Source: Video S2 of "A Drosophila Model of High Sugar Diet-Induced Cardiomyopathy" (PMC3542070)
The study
The authors keep adult Drosophila melanogaster on diets with different amounts of sugar, record the beating heart, and test how diet and particular signalling and metabolic genes bear on heart function. The fly heart is a linear tube.

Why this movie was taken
It is one of a set of live recordings of hearts from flies on different diets. This fly is wild type (the associated figure uses w1118), raised on standard cornmeal food and moved after eclosion to a high-sucrose diet (1.0 M sucrose; the control diet has 0.15 M) for three weeks. The heart is exposed by dissection and filmed with a high-speed camera, stated for the study as 100-140 frames per second. Single greyscale panel; no fluorescent marker or dye is mentioned for these recordings. No clock or scale bar is visible; the scale is not given. The file has 738 frames, only about 353 distinct, so many are repeats and the playback timing is uncertain.

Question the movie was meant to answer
How does the heart of a fly on this diet beat, in rhythm and in the movement of its walls?

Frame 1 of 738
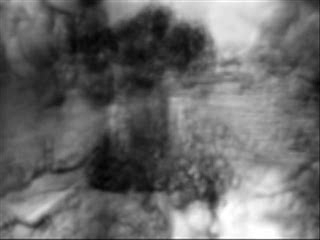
The adult fly heart is a tube of paired cardiomyocytes along the dorsal midline of the abdomen. Circular myofibrils in these cells squeeze the lumen, and a sheet of longitudinal muscle lies along the ventral side. Haemolymph enters through valved ostia and is pumped mainly toward the head. Pericardial nephrocytes flank the tube, and alary muscles tether it to the body wall. The beat is myogenic: calcium entering during each action potential, with release from internal stores, drives contraction, then calcium removal and potassium currents allow relaxation. Dissection removes central nervous input, so rhythm and wall movement largely report the heart muscle itself. The experiment asks how that muscle performs after three weeks of excess sucrose, which in other fly studies produces insulin resistance and fat accumulation.

Here the tube probably runs across the field, where fine parallel striations fit longitudinal muscle fibres lying over the lumen. The granular, rounded material beside it could be pericardial cells or fat body, and the dense sharp-edged band is probably pigmented cuticle behind the heart. With contrast coming only from unstained tissue, both walls are hard to trace. One frame cannot tell systole from diastole, or show any arrhythmia; the coming wall movements must establish that.

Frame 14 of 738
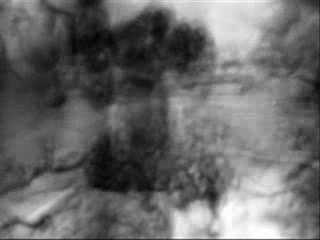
The heart goes through what is probably one brief beat. The tube stays relaxed through frame 7. By frame 10 the streaked border on one side has shifted inward, while the opposite border and its attached granular cells are drawn toward it, as expected when circular myofibrils shorten and narrow the lumen. By frame 12 these tissues are close to their resting positions, and they remain there at frame 14. The opposing movements argue against simple drift of the preparation and support the earlier placement of the tube.

Underneath, an action potential probably raised calcium throughout the cardiomyocytes, then calcium removal let them relax, with elastic recoil and alary muscle tension helping to reopen the tube. The prompt return gives no sign of a prolonged contraction in this beat. One beat cannot establish rhythm or a sugar effect, and repeated frames prevent reliable timing. The fading striations reflect compression, so they do not show myofibril loss.

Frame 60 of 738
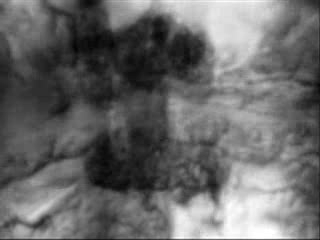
The heart has settled into repeated, complete beats. Between frames 14 and 60 it contracts near 23, 37 and 49 to 51, and is contracting again at 60. It reopens fully after each earlier beat, as at 47 and 57. At each contraction the opposing borders and the granular cells attached to them draw inward, and the straight longitudinal striations give way to a rumpled texture, probably as the wall folds while circular myofibrils shorten. The sharp side edge of the dark band stays in place, supporting its reading as cuticle behind the heart.

These contractions look similar in extent, and the tube returns each time to its frame 14 position. Calcium is therefore probably being cleared between beats, with a new pacemaker depolarisation ending each rest. The heart spends more of each cycle relaxed than contracted, with no sign of sustained contraction.

The beats so far come every 12 to 15 frames, too few to judge regularity. Taken at the recording speed, that spacing would be implausibly short for a fly heart: denervated adult hearts typically beat at 1 to 3 per second [PMC5459509]. The file therefore probably omits original frames and gives no true rate.

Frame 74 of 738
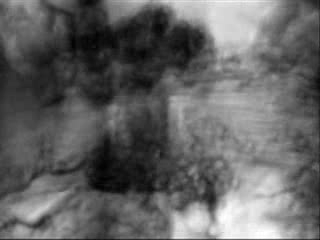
The heart relaxes from its frame 60 contraction and then stays in diastole. The contraction is still strong at 63. By frame 65 the opposing borders have moved most of the way apart, the granular cells have been carried back outward, and the longitudinal muscle lies flat again, with its straight striations replacing the rumpled texture. The last small part of the widening is over by about 69, and the borders then hold through frame 74. Reopening is therefore fast at first, with a short slow tail. Most cross-bridges in the cardiomyocytes have probably released early, and the last calcium removal and recoil of the wall and alary muscles finish the widening. The lumen then stays open until the pacemaker cells reach threshold again.

The middle of the last contraction was about 11 frames ago, and earlier beats were 12 to 15 frames apart, so this rest is not a pause. The tube shows no sustained contraction or failure to reopen.

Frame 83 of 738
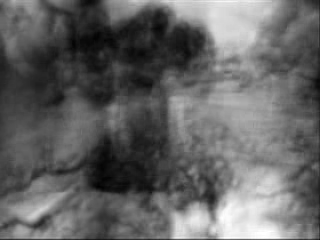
The heart ends its rest with another full beat. The tube is still open at frame 75, strongly narrowed by 77, partly reopened at 79 and close to its resting width by 80, where it stays through 83. At peak contraction both borders move inward and become dark, sharply defined lines, probably because the shortening wall thickens and folds, and the granular cells are pulled in with it.

The heart narrows on both sides of the cuticle band in the same frame, so the visible length contracts nearly together. In fly hearts, gap junctions spread the action potential between cardiomyocytes, which would explain this. The partly open state at 79 shows relaxation under way, probably as calcium is pumped back into stores and out of the cells, with elastic recoil widening the lumen.

This beat follows the last by about 15 frames, within the 12 to 15 already seen, so the intervals vary modestly and nothing yet marks a missed beat. The heart again relaxes completely.

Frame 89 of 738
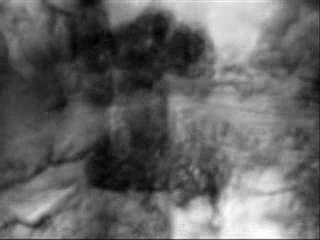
The heart starts another beat after a rest with no visible drift. The tube holds its open shape from frame 83 through 87, then by 88 both borders have moved inward on either side of the cuticle band, and the attached granular cells are pulled toward the midline. Such an abrupt onset fits a pacemaker action potential that opens calcium channels throughout the coupled cardiomyocytes, so their circular myofibrils shorten almost together.

The longitudinal muscle is tilted and rippled, but some of its straight striations survive, and the flanking tissues have made only about half the inward movement seen at frame 77. The wall is less fully shortened than then, either because systole is still building or because this beat is weaker. Frame 89 looks almost the same as 88, so it may be a repeat and cannot show a sustained contraction.

This is an onset and not a peak, so its spacing from 77 would understate the cycle. The beat arrives about when expected from the earlier 12 to 15 frame intervals.

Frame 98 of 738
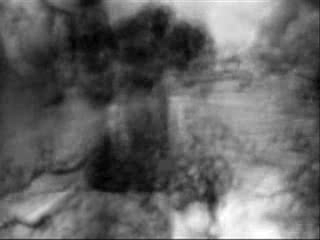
The heart completes the beat that was starting at frame 88 and returns to diastole. By frame 91 the circular myofibrils have shortened further, drawing both borders into the dark, sharp lines seen at frame 77. The modest narrowing at 88 and 89 was therefore systole still building, not a weaker beat. By 92 the tube has largely reopened and the granular cells have moved back outward. The borders settle slightly wider by 95 and hold through 98.

Calcium was probably still rising in the cardiomyocytes toward frame 91, then was cleared while elastic recoil and alary muscle tension reopened the lumen. The reopening in one file step is probably exaggerated by omitted frames, so it does not measure relaxation speed.

The contractions at 77 and 91 lie about 13 frames apart, inside the 12 to 15 seen so far. Rhythm varies a little from beat to beat without a pause, and each contraction is followed by near-complete relaxation.

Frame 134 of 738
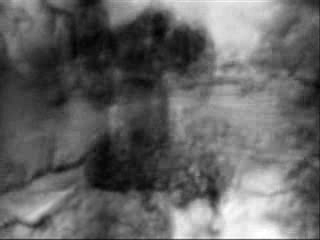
The heart goes through three more full beats, with strong contractions near frames 103, 115 and 131, and returns each time to the same diastolic size. The wall has not visibly lost its resting length or tension: through frames 121 to 127 the borders and attached granular cells hold their frame 98 positions. The last of these beats starts with modest narrowing by 129 and is full by 131, when both walls form sharp, folded lines on either side of the cuticle band. This is the same build-up as at frames 88 to 91, as expected if calcium, and the force of the circular myofibrils, rises over more than one step of systole.

Relaxation is under way by 132, with the borders still somewhat inward and the granular cells partly drawn in. At about 134 only a little narrowing remains, so the cardiomyocytes probably still hold a few attached cross-bridges. This follows nearly the same course as the reopening after 91, so relaxation has not slowed.

The intervals are about 13, 12 and then 15 to 16 frames. The last is the longest so far, through a longer rest and not a longer contraction.

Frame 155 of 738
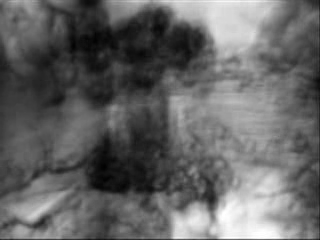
The heart finishes reopening after the frame 131 contraction, beats once more and relaxes fully again. It holds its resting width before the next beat, still open at 142, so the incomplete opening at 134 was a stage of relaxation, not lasting stiffness. At 144 the circular myofibrils have pulled both walls into sharp, folded lines and buckled the longitudinal muscle. By 147 most of the width has returned; the borders and granular cells are almost at rest by 149 and hold from about 151 through 155.

The fast-then-slow recovery has the same form as after frame 60. Most cross-bridges probably release early, while the last calcium removal and viscoelastic recoil of the wall and alary muscles set the short tail. Whether sugar lengthens that tail cannot be judged from this heart alone.

The contractions at 131 and 144 lie about 14 frames apart, so the longer rest before 131 did not begin a progressive slowing.

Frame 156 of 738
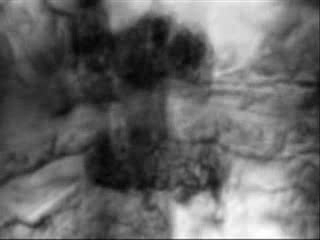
The heart fires again soon after it finished reopening, so the cardiomyocytes had recovered enough from the frame 144 beat to be re-excited. Within one file step both walls draw inward and sharpen into dark, folded lines on either side of the cuticle band. The granular cells on both flanks are pulled toward the midline, and the longitudinal muscle buckles so that most of its straight striations disappear. Calcium has probably risen throughout the coupled cells, engaging the circular myofibrils almost together.

This narrowing is already stronger than the early systole at 88, and takes fewer steps than the preceding relaxation after 144. Fast shortening followed by slower lengthening suits active force against gradual calcium removal and passive recoil, although an omitted frame could exaggerate the abruptness. Whether 156 is the peak is still open.

The spacing from 144 is about 13 frames, near the previous 14, so these latest beats look fairly regular by file frame count.

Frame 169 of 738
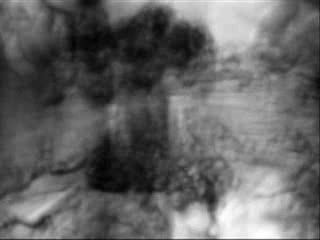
The heart has relaxed from the frame 156 contraction and now rests in diastole. At 159 both borders are still about half drawn in; by 161 they have moved back outward, the granular cells have followed them, and the longitudinal muscle is flat and straight again. Any further settling by 163 is slight, and the tube then holds through 169. The cardiomyocytes have probably lowered their calcium enough to release nearly all cross-bridges, leaving wall recoil and alary muscle tension to hold the lumen open. Filling through the ostia would be expected now, but neither haemolymph nor valves can be seen.

Reopening takes about the same few file steps, with the same slight final settling, as after 131 and 144. Relaxation therefore looks reproducible from beat to beat, with no sign of impairment. Whether 156 was the true peak remains unknown.

The heart is still at rest 13 frames after 156, so this cycle will exceed the preceding 13 to 14. It is still within the spread already seen, so it is not evidence of a pause.

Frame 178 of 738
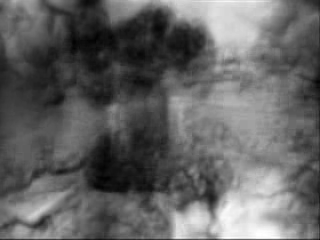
The heart ends its rest with another full beat and is open again by the current frame. At frame 171 the longitudinal muscle tilts and both borders edge inward. By 172 the circular myofibrils have drawn the walls into sharp, folded lines, with the granular cells on both flanks pulled toward the midline. Calcium has probably just begun to engage cross-bridges at 171, with force rising steeply afterwards; whether 172 is the exact peak is uncertain.

More than half of the width has returned by 175, nearly all by 177, and the tube is at rest at 178. This matches the reopening after 144 and 156, so the recovery of the wall is much the same in each beat. The faint striations now reflect compression, not lasting muscle buckling.

The contractions at 156 and 172 lie 15 to 16 frames apart, after two cycles of 13 to 14. The extra time falls in the rest before systole, while the contraction itself keeps its usual duration. The pacemaker interval probably varies from beat to beat.

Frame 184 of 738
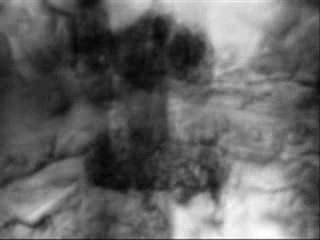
The heart holds a full diastole and then fires again. From frame 178 through 183 the borders and granular cells stay in place, so relaxation after the frame 172 beat was essentially complete by 178. The cardiomyocytes were probably near resting calcium while the pacemaker cells drifted toward threshold. By 184 the granular cells on both flanks have been drawn toward the midline, the walls are sharp and folded on both sides of the cuticle band, and the straight longitudinal fibres have buckled into swirls. Calcium has probably risen through the coupled cells and engaged the circular myofibrils nearly together; whether 184 is the peak is still open.

This beat follows the last by about 12 to 13 frames, after intervals of about 14, 13 and 15 to 16. The longer cycle therefore did not begin a progressive slowing. It is modest beat-to-beat variation, with no missed beat.

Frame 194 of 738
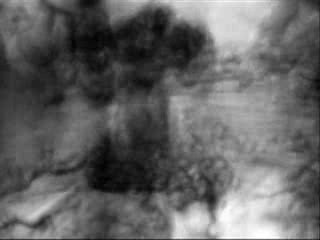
The heart completes its contraction, then reopens and enters diastole. Frame 187 shows almost the same narrowing as 184, with the walls still folded and the granular cells still drawn in, so the peak lies at or between these frames. Calcium and attached cross-bridges probably stay high enough to hold the circular myofibrils short across both views. The contractions at 49 to 51 and 60 to 63 likewise stayed narrow across successive views, so this is not a prolonged systole.

Most reopening then comes between 187 and 189: both borders move apart and the granular cells swing outward. By 191 the borders have settled slightly further, and they stay there through 194 as faint, straight longitudinal striations reappear. Calcium was probably cleared steeply once relaxation began, with recoil of the wall and alary muscles finishing the widening. The short tail resembles those after 156 and 172, and the muscle shows no sign of incomplete relaxation.

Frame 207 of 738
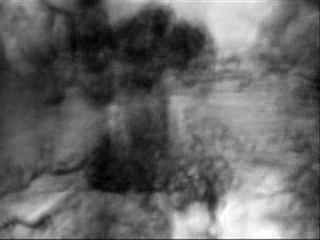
The heart goes through another full beat and is back in diastole. The tube is at rest at frame 194; by 196 the borders have edged inward, the granular cells are drawn slightly toward the midline and the longitudinal fibres tilt, much as at 171. Calcium has probably just begun to engage cross-bridges in the circular myofibrils. By 199 the contraction is as strong as in earlier beats, with both flanks pulled in as far as at 172, so force did not fall. At 201 the wall is still slightly inward and distorted, then it reaches its resting place by 203 and holds through 207.

The small residual at 201 is the tail of relaxation, probably as calcium removal and elastic recoil finish reopening the lumen.

This contraction follows the one at 184 to 187 by about 13 frames, one of the shorter cycles, so the pacemaker cells had recovered promptly.

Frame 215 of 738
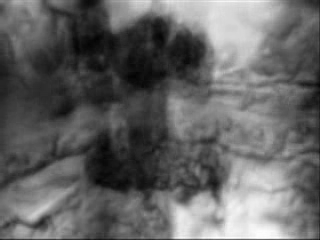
The heart fires again after a long diastole, with a full, strong contraction. From frame 207 through 212 the borders and granular cells hold their resting positions, so the wall neither kept widening nor regained tension while the pacemaker cells probably drifted toward threshold. By 215 the circular myofibrils have drawn both walls into sharp, folded lines on either side of the cuticle band. The granular cells on both flanks are towed toward the midline, and the straight longitudinal fibres have buckled. Calcium has probably risen throughout the coupled cardiomyocytes; whether 215 is the peak is open.

This cycle lasts about 17 frames, the longest so far, against about 13 for the two before it. Longer cycles also ended at 131 and 172, each followed by two shorter ones, so every third rest has been extended. The contraction has the usual strength, and only the diastole changes. In denervated fly hearts diastolic intervals are known to vary much more than systolic ones [PMC5459509]. Real beat-to-beat irregularity is therefore likely, though modest; one heart cannot tie it to sugar.

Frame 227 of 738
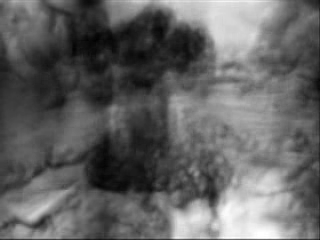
The heart relaxes from the frame 215 contraction, rests briefly and is probably starting another beat. At 217 the walls are still drawn in but their folds are softening, so the circular myofibrils have probably begun to release. Most of the width returns by 219 as the granular cells swing outward, and slight settling ends by 221. The tube then holds through 225, with calcium probably low and recoil of the wall and alary muscles keeping it open.

At 227 the granular cells on both flanks edge back toward the midline and the longitudinal fibres tilt slightly, much as at 171 and 196. New calcium entry has probably just begun to engage cross-bridges, but the shift is small and needs a following strong narrowing to confirm it.

If it is systole, this cycle is about 12 to 14 frames, so the preceding long rest was not the start of progressive slowing. A shorter cycle after a long one fits the pattern at 131 and 172.

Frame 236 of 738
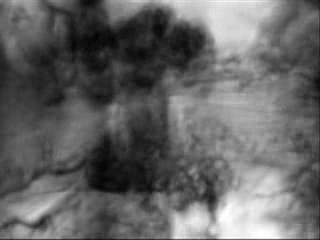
The heart completes the beat that began at frame 227, so that small inward shift was indeed early systole. By 229 the circular myofibrils have drawn both borders toward the midline. The walls form sharp, folded lines, the granular cells are pulled in, and the longitudinal muscle buckles into swirls beside the cuticle band. Calcium probably engaged only a few cross-bridges at 227, then many more as it spread through the cardiomyocytes.

Relaxation follows quickly: most of the width is back by 231, with one border still dark and slightly inward. The tube is close to rest by 233 and holds through 236 with only slight further settling. The last cross-bridges probably let go during that short tail, while wall recoil and alary muscle tension finish reopening the lumen.

Strong narrowing at 215 and 229 lies 14 frames apart, so the long rest before 215 was again followed by a shorter cycle. The beat itself looks much like earlier ones, so the variation lies mainly in the diastolic rest, which points to pacemaker timing more than to contraction or relaxation.

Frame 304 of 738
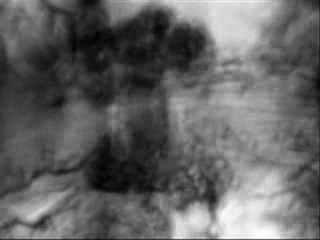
The heart keeps beating through this stretch, with full contractions near frames 242, 258, 272, 285 and 301, and keeps its diastolic size and contraction strength. From frames 291 to 296 the borders and granular cells lie almost where they did at 236. The wall has therefore not visibly dilated, stiffened or lost resting tension over this span, though such a short recording cannot show slow remodelling by sugar.

In the last of these beats the circular myofibrils narrow the tube strongly by 299 and slightly further by 301, when both walls become sharp, folded lines and the longitudinal fibres buckle. Calcium was probably still recruiting cross-bridges between those frames. By 304 most of the width has returned and straight striations reappear, but the border next to the dark tissue mass is still slightly distorted, probably as the last cross-bridges release and the wall recoils.

The intervals are about 12, 16, 14, 13 and 15 frames. Every third one is again the longest, while the contractions stay equally strong. The pacemaker is therefore probably varying its rest in a repeating way, without a missed beat or a long pause.

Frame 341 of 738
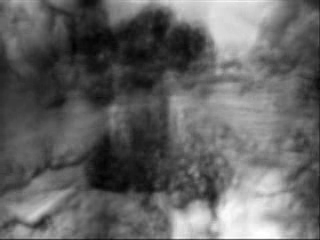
The heart contracts fully near frame 314 and again near 328 to 331, relaxes, rests and is probably starting the next systole. At frame 328 the circular myofibrils hold both walls in dark, folded lines, with the granular cells drawn toward the midline. The folds have softened by 331, but the tube is still narrow, so cross-bridges have probably only begun to release. Most of the width then returns by 333, and slight settling is over by about 336, leaving the longitudinal fibres straight through 339. This matches the fast-then-slow reopening seen before, with no residual contraction.

At 341 those fibres tilt faintly and the border beside the dark tissue mass smooths and shifts slightly, much like the early systoles at 171, 196 and 227. New calcium entry is probably beginning, though only a following strong narrowing would confirm it. If so, another shorter cycle of about 13 to 14 frames is ending. The two before it were unequal, about 14 frames from 300 to 314 and 16 from there to 330, so the alternation of shorter and longer rests continues.

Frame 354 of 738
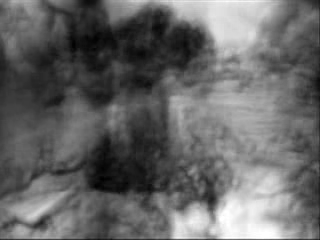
The heart completes the beat that was starting at frame 341, so the faint tilt of the longitudinal fibres there was early systole. By 343 the circular myofibrils have pulled both walls into sharp, folded lines, buckled those fibres and drawn the granular cells toward the midline. Calcium has probably risen through the coupled cardiomyocytes and recruited many more cross-bridges.

More than half of the width is back by 345, although the border beside the dark tissue mass is still dark and slightly inward. It settles by about 347 and the tube then holds in diastole through 354, with straight striations returning. The last cross-bridges probably release during that short tail, while wall recoil and alary muscle tension finish the reopening.

This contraction comes about 14 frames after the one at 328 to 331, a shorter cycle following one of 16. Contraction and relaxation remain consistent, while the rest between beats keeps alternating between shorter and longer values without a missed beat.

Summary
The fly heart is a myogenic tube. Pacemaker depolarisation is thought to spread through coupled cardiomyocytes and raise calcium, so that circular myofibrils narrow the lumen. Calcium removal and recoil of the wall and alary muscles then reopen it.

This heart kept beating through the whole file: 25 beats in frames 1 to 354, the span of the notes, and 26 more by frame 738. In each closely examined beat both walls drew inward and folded, the longitudinal muscle buckled and flanking cells were towed in (77, 91, 131, 144, 199, 215, 301, 343), while the cuticle behind stayed still. Most width returned within a few frames, with a short slow tail (147 to 151). The diastolic position at the end matches that at frame 83, and contraction strength barely varies, so both were stable.

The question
Largely answered for this one heart. The walls contract strongly, nearly together along the visible length, and relax fully. No beat shows sustained contraction, failed reopening or weakening.

The rhythm is continuous but uneven. Intervals run from 12 to 17.5 file frames, mean 14.4, and vary by about 10%, with no missed beat or long pause. Contraction lasts about 4 frames in every beat; the rest between beats is what changes. In the three-week low-sugar movie, measured the same way, intervals average 11.0 frames and vary by under 4%. This makes uneven frame sampling an unlikely cause. If the two files play at the same rate, this heart beats about a quarter slower, through longer diastole. A six-week high-sugar heart in the same set is far worse, with a rapid burst, a stop of about 240 frames and then slow beats. Mild irregularity with intact contraction is the fair reading here. With one fly per diet and no time or length scale, these comparisons suggest a sugar effect but cannot establish it.

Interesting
1. Longer intervals recur every third beat from about frame 103 to 313, then on alternate beats to about 391, and the average interval lengthens slightly, from 13.9 to 14.9 frames. The pacemaker or its calcium handling could be cycling between recovery states. Confidence is moderate that the pattern is present and low about its cause. Original timestamped recordings and electrical or calcium recordings, from several flies per diet, would test it.

2. Contractions look equally strong after short and long rests (144, 215, 229); across 51 beats, strength shows only a weak relation to the preceding interval. Calcium stores may refill well before the next beat, leaving little force–interval dependence. Confidence is moderate, because peaks are coarsely sampled and the range of intervals is small. Pacing hearts at set intervals with a calcium reporter, on both diets and with SERCA reduced, would test this.

3. The granular cells and the dark tissue mass move with every beat (169 versus 215). Their coupling to the heart is clear, but their identity as pericardial nephrocytes or fat body is not. Each beat may stir haemolymph around them, while they load the wall. Cell-type markers, nephrocyte uptake assays in arrested hearts, and local detachment would test both ideas.

